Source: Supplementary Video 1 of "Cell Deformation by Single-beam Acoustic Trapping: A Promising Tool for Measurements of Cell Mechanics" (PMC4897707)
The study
The authors use one highly focused 30 MHz ultrasound beam as a non-contact, label-free trap for single suspended cells, and test whether it can be used to study cell mechanics. They work with human breast cancer cell lines and use polystyrene microbeads as a comparison.

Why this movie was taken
It is the basic demonstration of the trap on one cell. A BT-474 breast cancer cell (described as weakly invasive), detached with trypsin-EDTA and suspended in HBSS in a dish with a Mylar film bottom, is filmed in bright field through an inverted microscope (20× objective, CCD camera). There is no fluorescent marker; grey levels are transmitted light only. Single panel, viewed in the plane transverse to the beam. The printed label "Trap On" marks when the ultrasound is on. The matching figure gives 22.13 Vpp input, about 1.64 MPa, 500 cycles per burst and 500 Hz burst repetition; these settings are assumed to apply here. Frame interval and scale are not given.

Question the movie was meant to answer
What, if anything, happens to the position, size, shape and outline of a suspended cell when the acoustic trap is switched on?

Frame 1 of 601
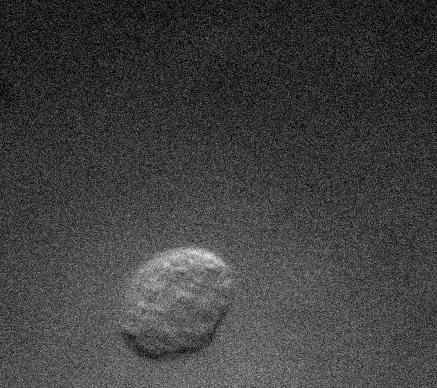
A single BT-474 breast cancer cell, stripped of its anchorage by trypsin-EDTA, is at rest before the ultrasound acts on it; no "Trap On" label is printed. Trypsin cuts adhesion proteins and EDTA removes the calcium that cadherins need. Without these attachments, detached epithelial cells generally round up as the contractile actomyosin cortex beneath the membrane pulls against internal pressure. This cell only partly fits that state: it is compact and shows no spread lamella or neighbour, yet it is about a quarter longer than it is wide. Its edge is also gently scalloped, probably from uneven cortical tension, small blebs or folded spare membrane. The mottled interior reflects refractive differences among organelles and cytoplasm, but the nucleus cannot be picked out. The bright-to-dark shading across the cell comes from uneven illumination, so it says nothing about polarity.

The cell's resistance to deformation should come from the cortex, membrane reserve, cytoskeletal network and nucleus. A focused 30 MHz beam can push on it because cell and saline differ in density and compressibility, and that force may move the cell, strain it, or both. This frame supplies the baseline position, size and outline. Whether the cell floats freely or rests lightly on the Mylar cannot be told from one frame.

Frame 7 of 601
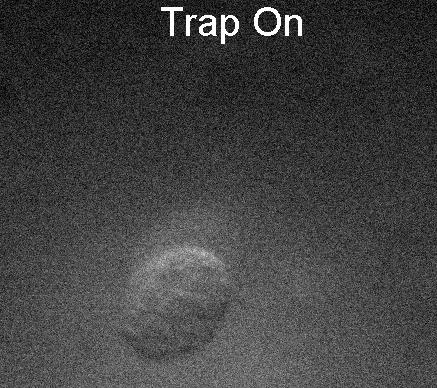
The ultrasound has just come on, and the cell is probably beginning to be carried sideways, its first response to the beam. Before the label appears it holds its place and outline. At "Trap On" its membrane edge and mottled interior fade at the old position, while a diffuse haze spreads about a third of a cell diameter beyond one side. A sharp but weakened cell beside a blur fits a cell that rested for part of the exposure and then moved; pure defocus would have softened the whole outline.

A jump this abrupt, in an unattached cell, points to an outside force, since crawling needs adhesion and actin turnover. That force may be a radiation-force gradient drawing the cell toward the beam axis, or streaming of the saline; this frame cannot separate them. If the motion is real, the cell was not firmly held by the Mylar. The haze is not evidence of swelling or blebbing, and strain cannot be judged until the outline sharpens.

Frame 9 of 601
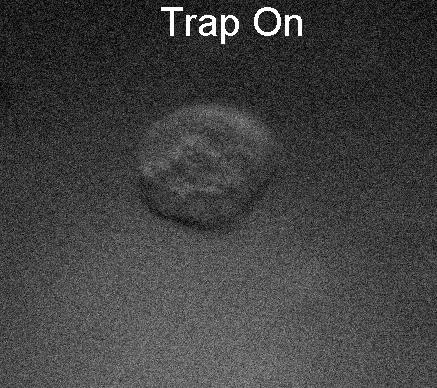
The cell has been carried bodily through the saline by about 1.2 of its own diameters, so the earlier haze did mark the start of transport, and its outline has grown in both directions. The old site is empty and the edge at the new one is already sharp, so the cell has stopped or nearly stopped there. A fast move followed by arrest fits a restoring radiation force that draws the cell toward the beam axis and vanishes there, although so short a hold does not yet prove trapping. The move also shows that any contact with the Mylar was weak.

The cell's long axis is about a tenth longer and its short axis about a quarter longer than before, so it covers roughly a third more area and looks rounder. Turning in the plane cannot enlarge an outline. The beam may be squeezing the cell along its axis and spreading its cortex sideways, using folded membrane as reserve; in similar single-beam traps, breast cancer cells widen as acoustic pressure rises, and this is read as flattening [PMC8433385, PMC9046201]. Tumbling could mimic it only if the cell had been standing with its longest axis along the beam, and a height or focus change could add some apparent width. Squeezing is therefore the likelier reading, but it is not proven.

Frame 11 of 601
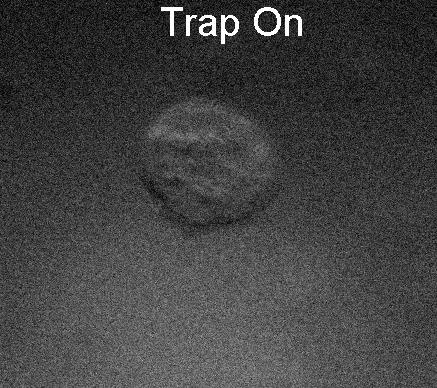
The cell stays at its new site but turns there: the trap holds its centre while leaving its orientation free. The bright streaks of its interior, likely organelle-rich or folded regions, keep their spacing yet swing together clockwise by about 40 degrees, and a bright patch at the cell margin shifts the same way. Such coherent movement fits a whole cell rotating better than cytoplasm flowing inside a fixed cortex, though tilting or a small focus change could add to the altered texture.

An uneven cell slightly off the beam axis could feel a torque from the radiation force, or be spun by swirling saline; these frames cannot separate the two. The area the cell covers stays about a third larger than before capture. Since the cell keeps this area while it turns, its orientation within the plane does not explain the earlier broadening; squeezing, an out-of-plane tumble at capture or a height change remain.

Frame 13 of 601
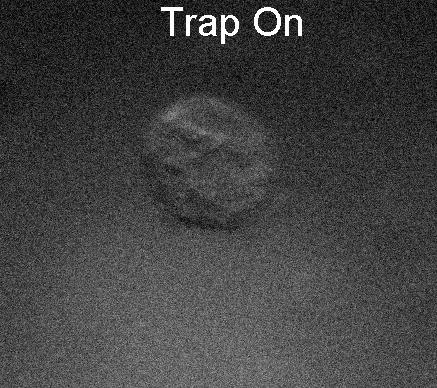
The held cell keeps turning in the same direction, probably because its centre is confined while its orientation is still free. A bright patch at the cell margin, the main internal streak and a patch on the opposite side all swing clockwise by roughly 20 degrees about a nearly fixed centre, half the previous step. Agreement between the margin and the deep interior fits a whole body rotating, with cortex, cytoplasm and organelles coupled together, and argues against cytoplasm streaming inside a stationary cortex. A turn that slows like this suggests a cell settling toward a preferred pose against saline drag rather than being spun steadily.

The cell's profile is no narrower; if anything it covers a few percent more area, with no blebs. Its lower streaks and far margin are less distinct, so some tilt or height change probably accompanies the turn. The dark lower rim stays on the same side, suggesting an optical edge effect rather than a structure of the cortex.

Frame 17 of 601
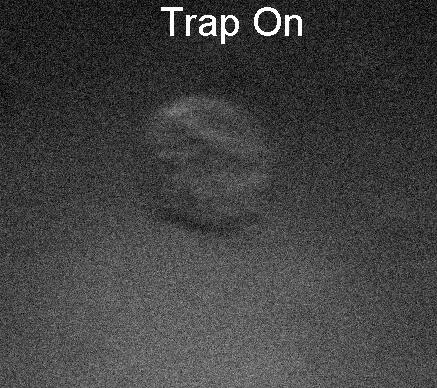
The cell stays captured at the same site, but its turning has slowed and it has probably shifted or tilted along the beam axis. The marginal bright patch and main internal streak swing clockwise by only about 5 to 10 degrees, compared with roughly 20 degrees before. An uneven cell settling toward a preferred orientation would slow like this, as viscous drag from the saline balances a fading torque, though that is a guess from a few frames.

The cell's interior and margin then soften together in one step while its centre holds. Spin blur would smear the edge more than the centre, so a change in height relative to the focal plane fits better. A focused beam can push along its axis as well as draw a cell sideways, so firm lateral holding need not mean firm axial holding. The cell's profile shows no clear change in width and no blebs, but the softened edge cannot reveal small strains in the cortex.

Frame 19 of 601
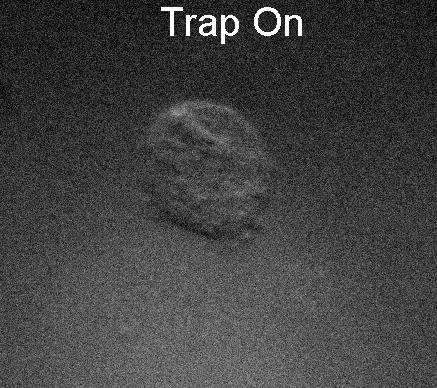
The trapped cell has probably moved back toward the focal plane while turning a little further, so its sideways hold still leaves it some freedom in height and tilt. Its margin and streaked interior sharpen again, which makes the earlier softening a reversible change of height, tilt or motion blur rather than loss of internal structure. The interior pattern as a whole is only about 4 degrees farther clockwise, so the turn that began at capture is still dying away. The bright marginal patch barely moves, as such a small turn allows, though some tilting out of the plane is possible.

The cell's centre shifts by only about two hundredths of its diameter, small beside the capture jump and consistent with wobble in a restoring trap. With the outline readable again, the cell shows no blebs and no clear further widening beyond what appeared soon after capture.

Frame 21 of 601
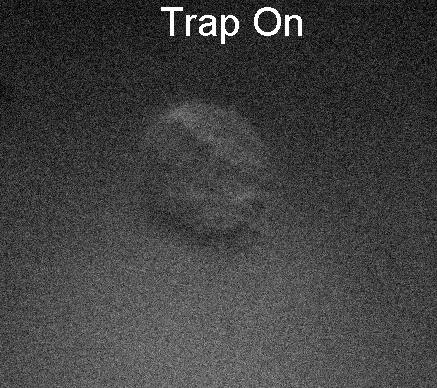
The cell remains held sideways, but its sharpness drops again, so it has probably moved slightly in height or tilted once more. Its centre and the bright marginal patch stay nearly in place while the membrane edge, the streaked interior and the dark lower rim all fade together. This is the second such softening, after a recovery in between. That fits a cell bobbing or rocking along the beam axis, where the hold may be weaker than it is sideways, but motion during the exposure could look the same.

The main internal streak is broader and about 4 degrees steeper, so clockwise turning continues slowly. The cell's profile seems a little rounder, yet with so faint an edge this cannot be read as the cortex relaxing or being squeezed. No bleb or rupture is visible.

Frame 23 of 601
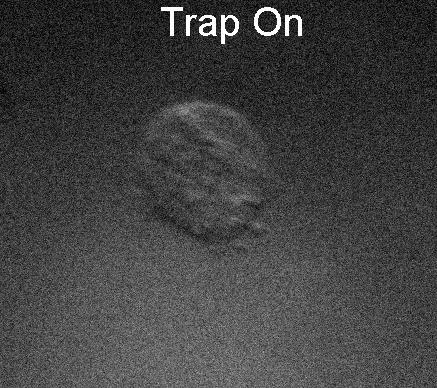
The cell is still held sideways and has probably rocked or bobbed back toward the focal plane, while its clockwise turn creeps on. Its membrane edge and streaked interior sharpen again while its centre stays within a few hundredths of a cell diameter. This second recovery argues against loss of internal structure and fits a body with some freedom in height or tilt inside a firmer lateral hold, although motion blur remains possible.

The whole interior pattern swings about 4 to 5 degrees farther, far slower than the first turn, as expected of a cell nearing a preferred orientation against saline drag. Near the lower end of the main streak's side, small bright and dark patches now give the margin an uneven look. They may be membrane folds or small blebs brought into view by tilt; one frame cannot show that they are new. The overall profile is no clearly wider than soon after capture, so no further spreading is shown.

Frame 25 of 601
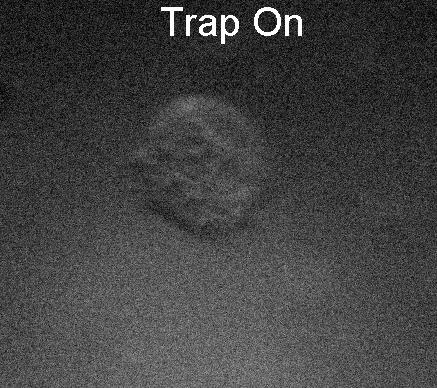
The cell stays captured but drifts or rocks slightly as a unit. Its bright marginal patch, main streak and dark lower rim all shift the same way by a few hundredths of a cell diameter, while the streak keeps nearly the same slope. Since the parts move together with little in-plane turning, this is probably a small wobble within a restoring trap rather than internal flow or stretching.

The cell's edge softens for the third time, again with the centre almost in place, which supports repeated changes in height or tilt, though motion blur could contribute. The small outer patches seen earlier at the lower margin are not visible now, but an edge this soft could simply hide them, so their disappearance says nothing about whether they are folds or blebs. A faint patch now stands out on the opposite flank and makes the profile uneven there. Tilt could expose such a fold, so it is not evidence of blebbing.

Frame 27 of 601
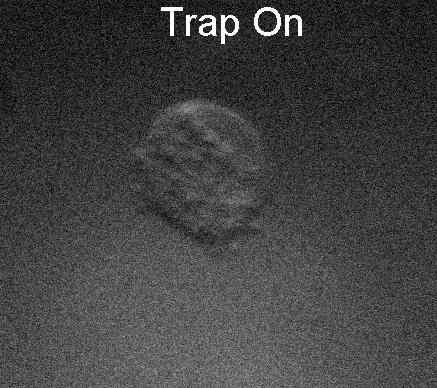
The cell is still trapped and has probably rocked or bobbed back toward the focal plane, its third recovery of sharpness. Its upper membrane edge is again a thin, smooth arc and the streaked interior is distinct. The marginal patch and dark lower rim move back together by only a few hundredths of a cell diameter, and the main streak turns clockwise by no more than about 2 degrees. Orientation therefore looks nearly settled, while height or tilt still varies; motion blur remains possible.

The flank patch persists as a small bump beside the smooth arc, and uneven patches are visible again at the lower margin on the other side. They are probably folds or small blebs carried by the cell, but nothing shows that the beam made them. The cell covers about half as much area again as it did before capture, most of that gain was already present at capture, and the outline is not clearly growing now. Sustained squeezing could hold it there, but this view cannot show the cell's thickness.

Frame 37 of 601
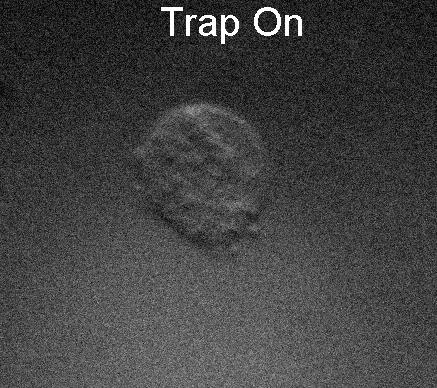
The cell has nearly settled: it stays captured and its edge now stays sharp, so both the early turning and the repeated loss of focus have largely died away. Its main streak turns only about 3 degrees farther clockwise, and the cell as a whole creeps by about two hundredths of a diameter back toward the side it came from. A cell held in a restoring trap, with saline damping its motion, would settle like this. The longer hold strengthens the case for trapping over steady streaming, which would tend to keep carrying or spinning the cell.

The flank bump and uneven lower margin persist, supporting their reading as folds or small blebs that belong to the cell. At that lower margin, a continuous dark edge gradually breaks into separate dark and bright patches, while the rest of the pattern barely changes. Slight tilting probably exposes different folds; local cortical rearrangement is possible but unproven. The profile remains broad without clearly widening or rounding, so no strong progressive squeezing is evident over this interval.

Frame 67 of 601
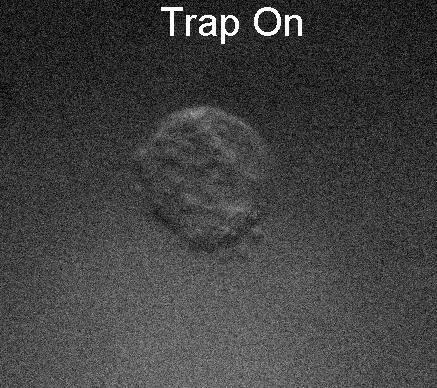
The trap keeps holding the cell close to one spot, with its orientation nearly fixed, as expected when a restoring force is balanced by drag from the saline. Besides small wobble, the cell creeps by about two hundredths of a diameter in the same direction as before. The main streak keeps its slope to within 1 to 2 degrees, while the texture below it changes at the end, so a small late tilt is likely.

At the lower margin, the dark edge that had broken into patches is again more continuous, with small bright and dark bumps lying just outside it. This partial reversal favours tilt over lasting cortical rearrangement. The bumps and the flank projection persist without clear growth, as small blebs or folds on the cell surface would. The profile shows no clear widening or rounding, so continued trapping produces no visible progressive strain here.

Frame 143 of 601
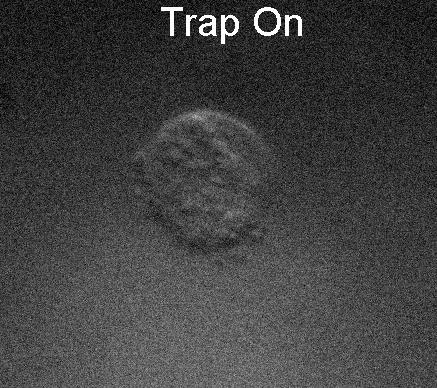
The trap still holds the cell, which turns about 3 degrees farther clockwise early in the interval and then keeps that pose, while its centre creeps another two hundredths of a diameter the same way before levelling off. Position and orientation thus approach a steady balance between restoring force, any residual torque and saline drag. The small late tilt or turn suspected earlier did continue, but it stopped by about frame 91 rather than growing into renewed rotation.

The dark lower rim and the bright bands just inside it weaken, recover and weaken again, while the flank projection and the bumps outside the lower margin persist. Such reversible changes fit slight rocking or bobbing better than progressive cortical remodelling. The cell shows no growing bleb, rupture or clear further widening, so any strain added here is too small to resolve, beside the broadening already established soon after capture.

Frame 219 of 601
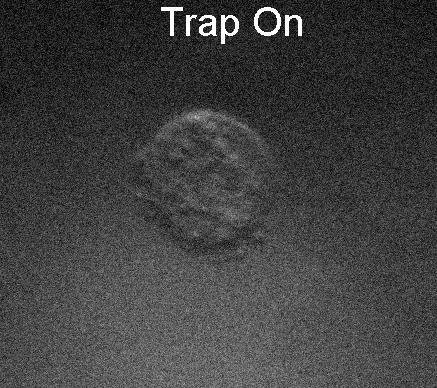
The trap still holds the cell at the same spot and in nearly the same orientation, so the balance between restoring force and saline drag persists. The bright marginal patch wanders by only a few hundredths of a cell diameter without net drift, and the main streak keeps its slope.

The lower part of the cell changes slightly: a small bright patch just inside the dark rim becomes clearer and stays, and a dark line later appears above it. Because the upper half keeps its pattern, whole-cell turning in the plane cannot explain this. A small tilt or height change bringing other folds or organelles into focus is the likelier cause, though slow local movement of organelles or cortex is possible in a living cell.

The flank projection and lower bumps persist without growing, and the profile neither widens nor rounds. Any continuing creep under the acoustic load is therefore too small to resolve here.

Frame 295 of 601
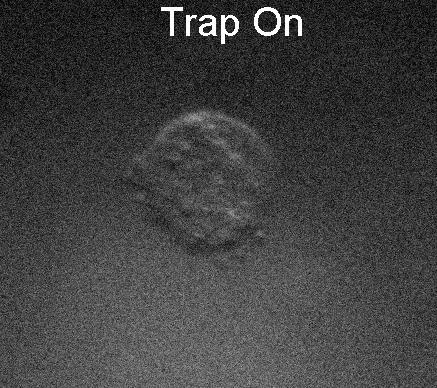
The trap keeps the cell at the same spot, and its pose holds until it rocks back by about 2 degrees counterclockwise near the end. The marginal patch wanders by only a few hundredths of a cell diameter, so the force balance persists, with the cell free to swing slightly about its preferred orientation.

On the flank below the projection, a small bright spot outside the dark edge has stayed with the cell since it settled and only fades and sharpens here, so it is probably a lasting fold or small bleb. At the very end, as the cell rocks, a dark streak appears just above that spot and the uneven margin reaches outward by less than a tenth of a cell diameter, while the opposite arc barely moves. A small tilt bringing membrane folds or blebs into profile is the likelier cause, because the change coincides with the rocking. Local bleb growth, where membrane bulges from a weakened cortex, is possible but would need to continue to be convincing. A one-sided change this small does not show that the beam is squeezing the whole cell.

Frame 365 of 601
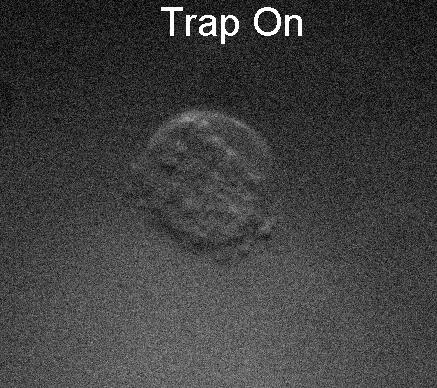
The cell stays trapped, but late in this interval it begins to turn counterclockwise by several degrees within the hold. Most of the period shows only slow swings of 2 to 3 degrees, with the main streak and lower rim steady. Then, within a few frames, the interior pattern and bright marginal patch swing together while the cell's edge softens briefly, so some tilt or height change accompanies the turn. The turn is opposite to the early rotation, as expected if a weak orienting torque lets the cell rock about a preferred pose. Streaming that kept spinning it one way fits less well.

During the turn the bump at the opposite lower margin looks larger and lies farther out, and the dark rim beside it starts to thin and break up. Tilt bringing lasting folds or blebs into profile probably explains this, though local bleb growth is possible if the bump keeps enlarging. On the other flank, the bright spot and outward dark streak last for most of the interval and blur only as the cell turns, so their loss is probably a focus effect. The whole cell does not clearly widen.

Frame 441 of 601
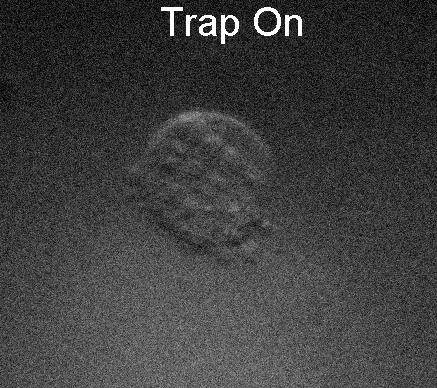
The trap still holds the cell at one spot, and the counterclockwise turn is completed early and then kept: the interior settles about 5 to 6 degrees from its previous pose and stays there to the end of the interval. The cell therefore has more than one orientation at which torque and saline drag nearly balance.

The enlarged bump at the lower margin shrinks early, while a second bright patch appears beside it, nearer the cell's underside, and persists, more diffuse by the end. The dark rim inside them remains interrupted beside the patch. Because the patch arises just after the turn, tilt bringing neighbouring folds or small blebs into profile is a good explanation. A bleb formed where membrane separates from a weakened cortex is also possible: the patch lasts for the rest of the interval, and its outer edge creeps outward by several hundredths of a diameter.

The flank projection and uneven edge below it vary slightly. The interior pattern is now spaced about 3 percent wider than soon after the cell settled, mainly along one direction. That could be slow creep of the loaded cell or a small tilt, and the outline is too irregular to decide.

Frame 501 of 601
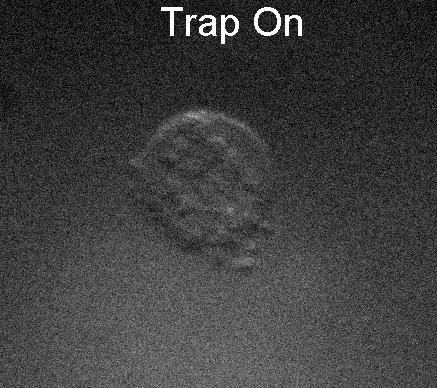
The trap holds the cell's centre while the cell probably turns clockwise by a few degrees, still rocking within a pose that is only loosely fixed. The flank projection creeps upward along its side by about a twentieth of a cell diameter, and late in the interval the marginal patch shifts slightly the same way around the edge. A weak torque or residual streaming could turn an uneven cell this little; the steady centre again fits a restoring lateral force.

The patch outside the lower margin first elongates, then splits late on into an inner spot and a brighter outer one that ends nearly a tenth of a diameter farther out. The neighbouring bump fades and the dark rim breaks up beside it. In-plane turning alone would not carry the patch outward, so tilt probably exposes another fold or bleb. A small bleb extending from a locally weak cortex is now more plausible, but unproven. The opposite arc keeps its curve, so the cell shows no overall widening.

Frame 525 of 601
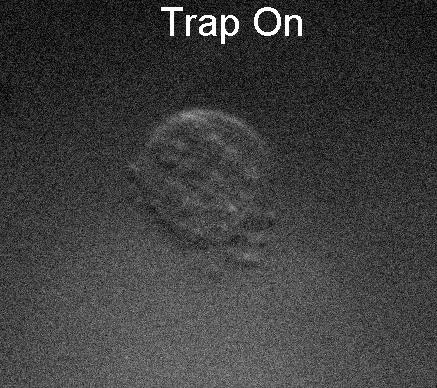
The trapped cell makes a small counterclockwise turn about a nearly fixed centre, reversing the clockwise creep of the last interval, and a new projection comes into view under its lower pole. At first it continues slightly clockwise. Then, in one quick step from about frame 517, the marginal patch and flank projection move counterclockwise around the edge, while a bright spot deep in the lower cell and the patch outside the lower margin move in the same sense. The step is roughly 5 degrees, and it holds to the end. Because edge and interior turn together, cortex and organelles are probably moving as one body. Back-and-forth turning fits a weak torque toward a preferred pose, or fluctuating streaming, better than steady spin.

During the same step, a faint, separate projection with a dark tip appears beyond the dark lower rim, reaching about a fifth of a cell diameter past it. The patch already outside the rim does not extend and moves slightly up and inward. The timing suggests that tilt swings a fold or existing bleb out from beneath the cell, though a bleb inflating through a weak spot in the cortex could appear as quickly. The opposite arc keeps its curve, and the cell body shows no abrupt widening.

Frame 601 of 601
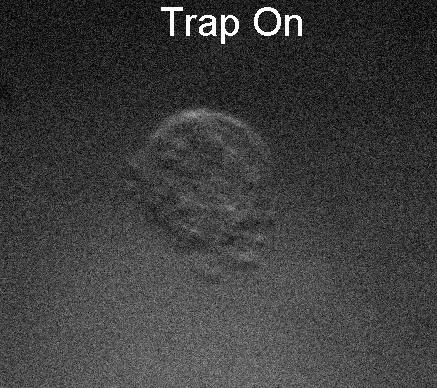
The trap still holds the cell at one spot at the end of the movie, and the cell creeps back clockwise by about 2 degrees. The marginal patch and flank projection edge clockwise around the rim, close to the usual wobble, while the bright spot deep in the lower cell hardly moves. Small reversals around a fixed centre fit a restoring lateral force with a weak, fluctuating torque.

Under the lower pole, the faint projection persists and fills out into a rounded, bright-centred bulge whose dark tip moves outward by a few hundredths of a diameter. The bright patch beside it stays put. A rounded shape that lasts and slowly extends, while the cell turns very little, makes a bleb more plausible than a passing fold, but without a membrane or actin marker slow tilt remains possible. The dark patch at the lower margin also becomes a band reaching inward, with stripes beside it.

The upper arc keeps its curve, with no rupture. Capture and lasting confinement are clear. The cell body covers about one and a half times its area before trapping, most of it gained at or soon after capture, so squeezing is likely; but height is not seen, and without a trap-off phase neither release nor elastic recovery can be tested.

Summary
A trypsinised BT-474 cell has no anchorage, so acoustic force opposed mainly by saline drag can move it, while its actomyosin cortex, spare membrane and interior resist deformation. The cell rests with a compact, somewhat elongated outline (frame 1). When the trap comes on (frame 7) it is carried about 1.2 diameters, and at frame 9 it is at the new site covering roughly a third more area. It then turns clockwise by about 85 degrees in ever smaller steps (about 40, then 20, then a few degrees each, frames 9–37), while sharpness dips and recovers three times (frames 17–27), probably from changes in height or tilt. Afterwards it stays captured to frame 601. Its centre creeps by about a twentieth of a diameter up to about frame 343, then partly returns. Its pose swings by a few degrees, with quick counterclockwise steps near frames 363 and 520 and slow clockwise returns. Steady lateral confinement with freer orientation fits a restoring radiation force; streaming may contribute. Real times cannot be given without a frame interval.

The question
Position is clear: the cell is captured across frames 7–9 and held to frame 601. Size and shape also change: the body covers about 37 percent more area at frame 9 and about 50 to 60 percent more from frame 13 to the end, or roughly a quarter more in mean diameter, and it becomes rounder. Both axes lengthen, and the area stays large through the 85-degree turn, so orientation within the plane cannot explain it. A sharp edge in most later frames argues against focus as the whole cause. The polystyrene bead in the study's comparison movie is also captured but keeps its apparent width within a few percent, so trapping does not in itself enlarge an outline. Flattening along the beam is therefore the likely cause, as inferred in similar traps, where area rose about 9 percent for weakly invasive breast lines at 1 MPa [PMC8433385] and 16 to 66 percent for leukaemia cells at 0.86 MPa [PMC6200731]. A tumble of a cell first standing on end cannot be excluded, height is not seen, and one cell with no trap-off phase cannot show recovery.

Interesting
First, the cell turns early and then settles near a preferred pose, with small reversals. Uneven shape or internal density, perhaps an off-centre nucleus, could create an orienting torque. The turn is secure, its cause a guess. Nuclear staining, repeated captures and tracer beads to map streaming would test it.

Second, projections accumulate along the lower margin: a bright patch appears soon after the turn near frame 363, extends outward, and splits before frame 501; another projection appears below the rim near frame 520, rounds up, and lasts to frame 601. Two of these changes begin with quick turns, which favours tilt bringing folds into view, but the slow outward movement afterwards makes blebs plausible. Confidence is moderate to low. Membrane and F-actin labels, with blebbistatin and an untrapped control, would separate these.

Third, after the large early broadening, the interior pattern spreads by only about 3 to 5 percent between frames 37 and 601, mostly along one direction. This could be slow creep under sustained load, or tilt; confidence is low. Side-view or fast z-stack imaging, with pressure steps and a trap-off phase, would show whether the cell really flattens, creeps and recovers, and whether the early focus changes mean weaker confinement along the beam axis.

